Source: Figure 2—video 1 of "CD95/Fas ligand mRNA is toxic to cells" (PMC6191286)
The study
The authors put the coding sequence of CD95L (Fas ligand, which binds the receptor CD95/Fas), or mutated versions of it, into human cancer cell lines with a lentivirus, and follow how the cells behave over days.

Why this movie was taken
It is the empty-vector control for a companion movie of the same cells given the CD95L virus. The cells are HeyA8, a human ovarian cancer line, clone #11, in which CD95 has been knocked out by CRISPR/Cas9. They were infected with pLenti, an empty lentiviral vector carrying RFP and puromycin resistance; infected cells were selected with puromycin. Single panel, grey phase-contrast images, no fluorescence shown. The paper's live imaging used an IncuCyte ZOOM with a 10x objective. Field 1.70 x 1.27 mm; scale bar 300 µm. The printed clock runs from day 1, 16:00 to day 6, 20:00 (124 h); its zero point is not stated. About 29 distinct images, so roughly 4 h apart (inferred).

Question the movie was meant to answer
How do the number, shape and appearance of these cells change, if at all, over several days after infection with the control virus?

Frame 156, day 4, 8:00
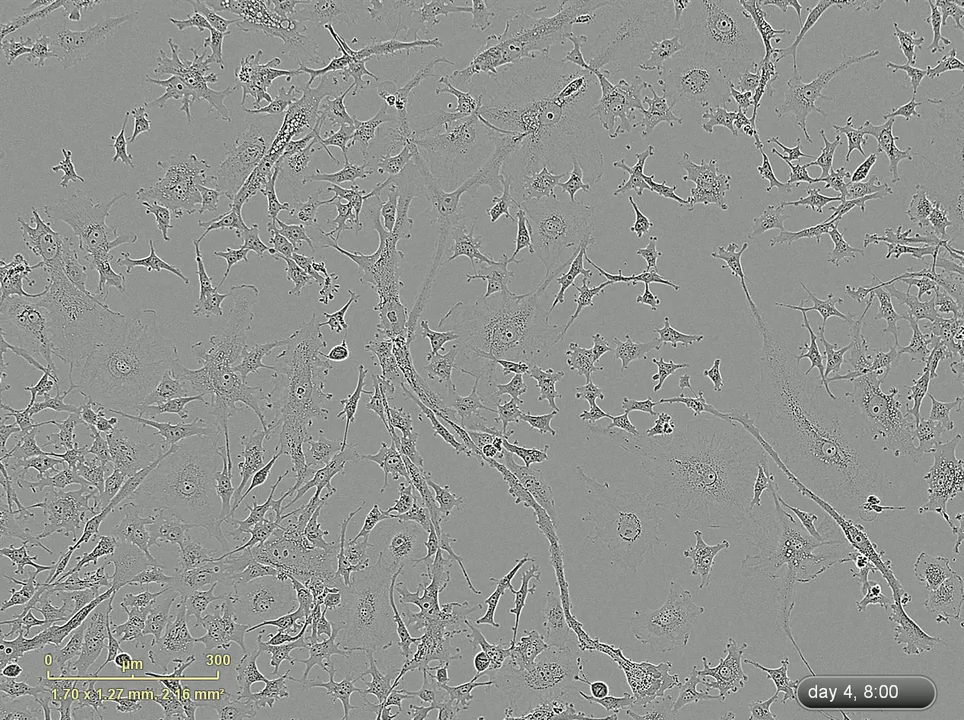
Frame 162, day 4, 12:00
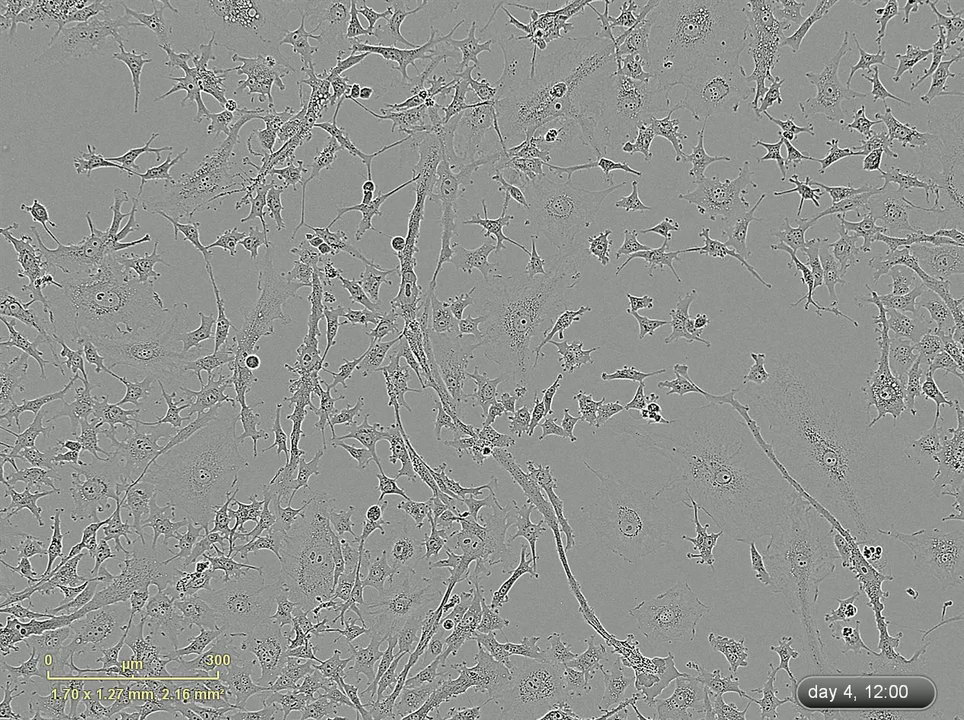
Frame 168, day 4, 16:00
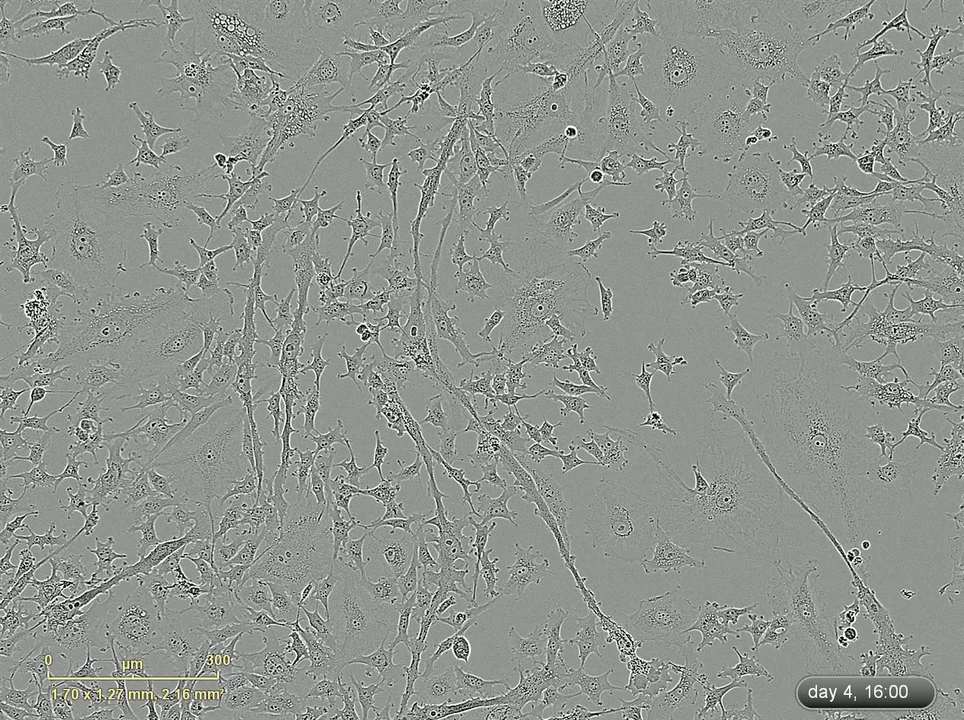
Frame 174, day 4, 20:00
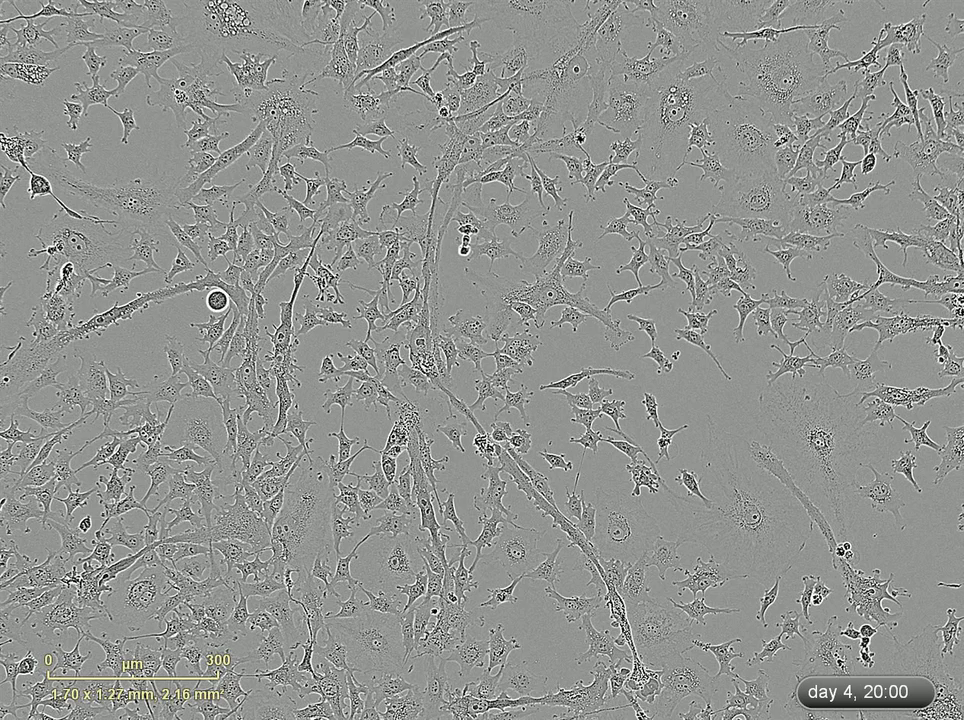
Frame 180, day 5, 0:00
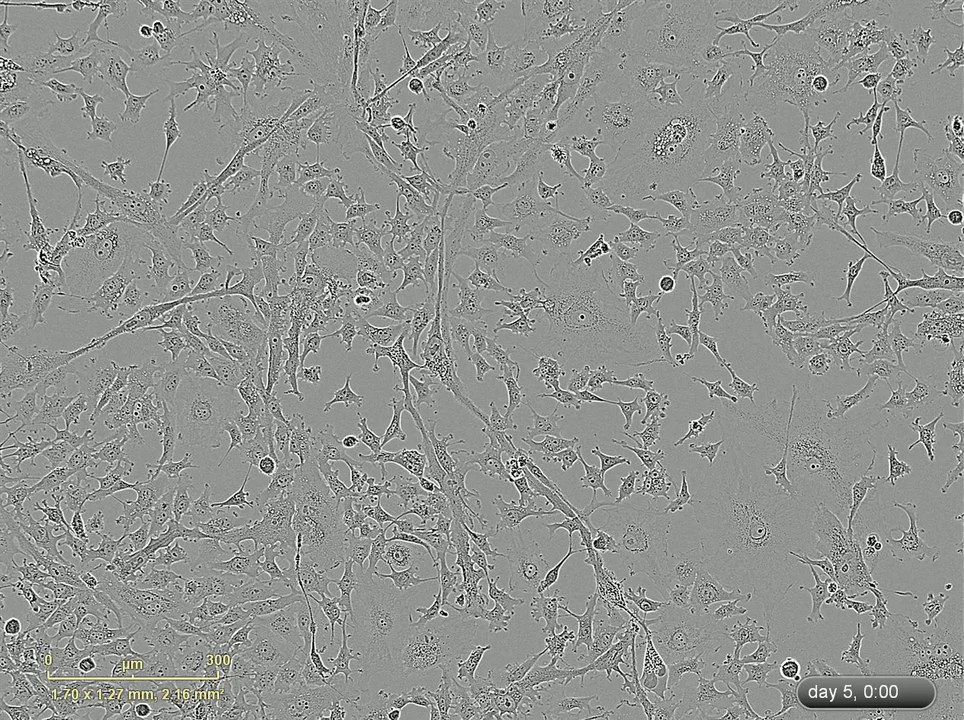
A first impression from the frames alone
Some giant, probably polyploid cells in the empty-vector control seem to round up and split in two rather than staying arrested. Seen: spheres about 35-45 µm wide, clearly larger than ordinary mitotic cells, appear where or beside where broad flat cells lay. The earlier ones are gone by the next image. After those at frames 174 and 210, two broad cells with separate nuclear regions lie at or beside the place (frames 180 and 216). The sphere at frame 240 leaves no recognisable pair, and the one at frame 246 has no later image reviewed here. Inference: at least some giants remain able to enter mitosis, so they may feed the growing population rather than only being diluted by small cells. Known from other work: polyploid giant cancer cells can produce progeny. Polyploidy and cytokinesis are not shown here, and a binucleate cell or incoming neighbours could mimic a pair.

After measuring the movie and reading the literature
Some oversized cancer cells round up and divide
Seven unusually large rounded cells appear in this control culture of ovarian cancer cells; two are followed by two large neighbouring cells, as if they had divided, while the fate of most cannot be told from pictures four hours apart.

HeyA8 ovarian cancer cultures contain a minority of very broad flat cells. Can those in the empty-vector control still divide? 

DNA content, spindle shape and sister identity cannot be tested here, and my one automated pairing test came out against pairing: two large texture blobs occur near 18% of random points, and it found none beside two of the three spheres tried. It also misses pairs the eye sees, so the case rests on images scored by eye, not blind.

The spheres are real. Repeats removed, the movie has 42 images 4 h apart. Of 275 rounded bodies the median diameter is 21.6 µm; seven reach 30 µm, including all five the first reader named. 

Two of those seven are followed by two large cells. Frame 210 (41 µm) gives two granular cells with a bright boundary at 216, still two at 222; frame 150 (35 µm) arises where a flat giant lay and gives two separated large cells at 156, a pair the first reader overlooked. Frame 174 may have left one binucleate cell. Four cannot be scored. Random crops rarely show such pairs: none in 15 at frame 156, one or two possible in 15 at 216. But even ordinary rounded cells leave a recognisable pair in only about 2-4 of 6, so missing pairs mean little. 

Elsewhere, both bodies of 30 µm or more in the sparse CD95L culture are followed by two adjacent cells. In shScr none of six gives a clear pair, and two are followed by one large flat cell; in shL3 one of three is possible. Over four movies: 4 clear pairs, 2 ambiguous, 2 single, 10 unscorable, of 18. 

Best reading: some oversized cells divide, others round up and flatten again, perhaps after slippage or failed cytokinesis, which is inferred. At least one true division in this movie is about 80% likely. That giants feed the growing population is unsupported. 

The source figures for this setting plot confluence and death or show end-points; the text I read does not mention it. The nearest paper opened reports that spontaneous slippage occurs in cancer cells and that the polyploid cells can then divide bipolarly, also in controls; ovarian giants are known to give progeny. What is left is one more cell line, hence a new case of a known kind. Fast imaging with a nuclear label, plus DNA content in uninfected clone #11, would settle it.

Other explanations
1. One binucleate cell (failed cytokinesis): about even odds for main f174; unlikely for f210, where a boundary is seen at f216 and two cells at f222. 
2. Incoming neighbours mimic a pair: about 25% for f150, about 15% for f210. A check cannot exclude it; a check argues against it but was not blind. Least likely in the sparse CD95L movie. 
3. Detachment or death without mitosis: open for f240 and f246. A CD95L-movie body (f186, 29.5 µm) rounded and stayed a shrunken granular body, so this does happen. Disfavoured for f150 and f210. 
4. Large near-diploid mitotic cells: not excluded. Diameter cubed is about 3.7-6.9 times the median for the six largest, but the median pool is mixed. 
5. Repeated-frame or display artefact: rejected.

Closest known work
Nearest, opened at passages: PMC6721694, MGC-803 and MCF-7. It states mitotic slippage is spontaneous but rare in human cancer cells, and that the resulting polyploid cells then undergo bipolar division, multipolar division or apoptosis, in control as well as heated cells. Same: unstressed large cells dividing in two or failing. Differs: other lines, labelled by origin; HeyA8 is left as new. 
PMC9957731 (opened at passages): ovarian carcinoma organoids, ordinary and asymmetric mitosis and nuclear division without cytokinesis in polyploid giants. Differs: organoids, stress on missing cytokinesis. 
PMC5177773 (only a reference-list passage returned; abstract): paclitaxel-made giants in labelled ovarian cells. 
PMC4137091 and PMC3858113 (abstracts only): ovarian giants, HEY in the first, give daughters, by budding after cobalt chloride in the first.

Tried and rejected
Texture-blob pair test: against pairing, and blind to pairs the eye sees. A strict template threshold missed most spheres and was loosened; checks gave no output. Random-crop comparison kept but not blind. Ordinary-sphere control: only 6 met the filter, about 2-4 gave a recognisable pair. Comparing division rates between movies rejected: too few events. Counting f240, f246 or f174 as divisions rejected. My first draft's wording that a two-cell outcome is seen in 2 of 3 other movies was too strong and is withdrawn: clear in one, possible in another.

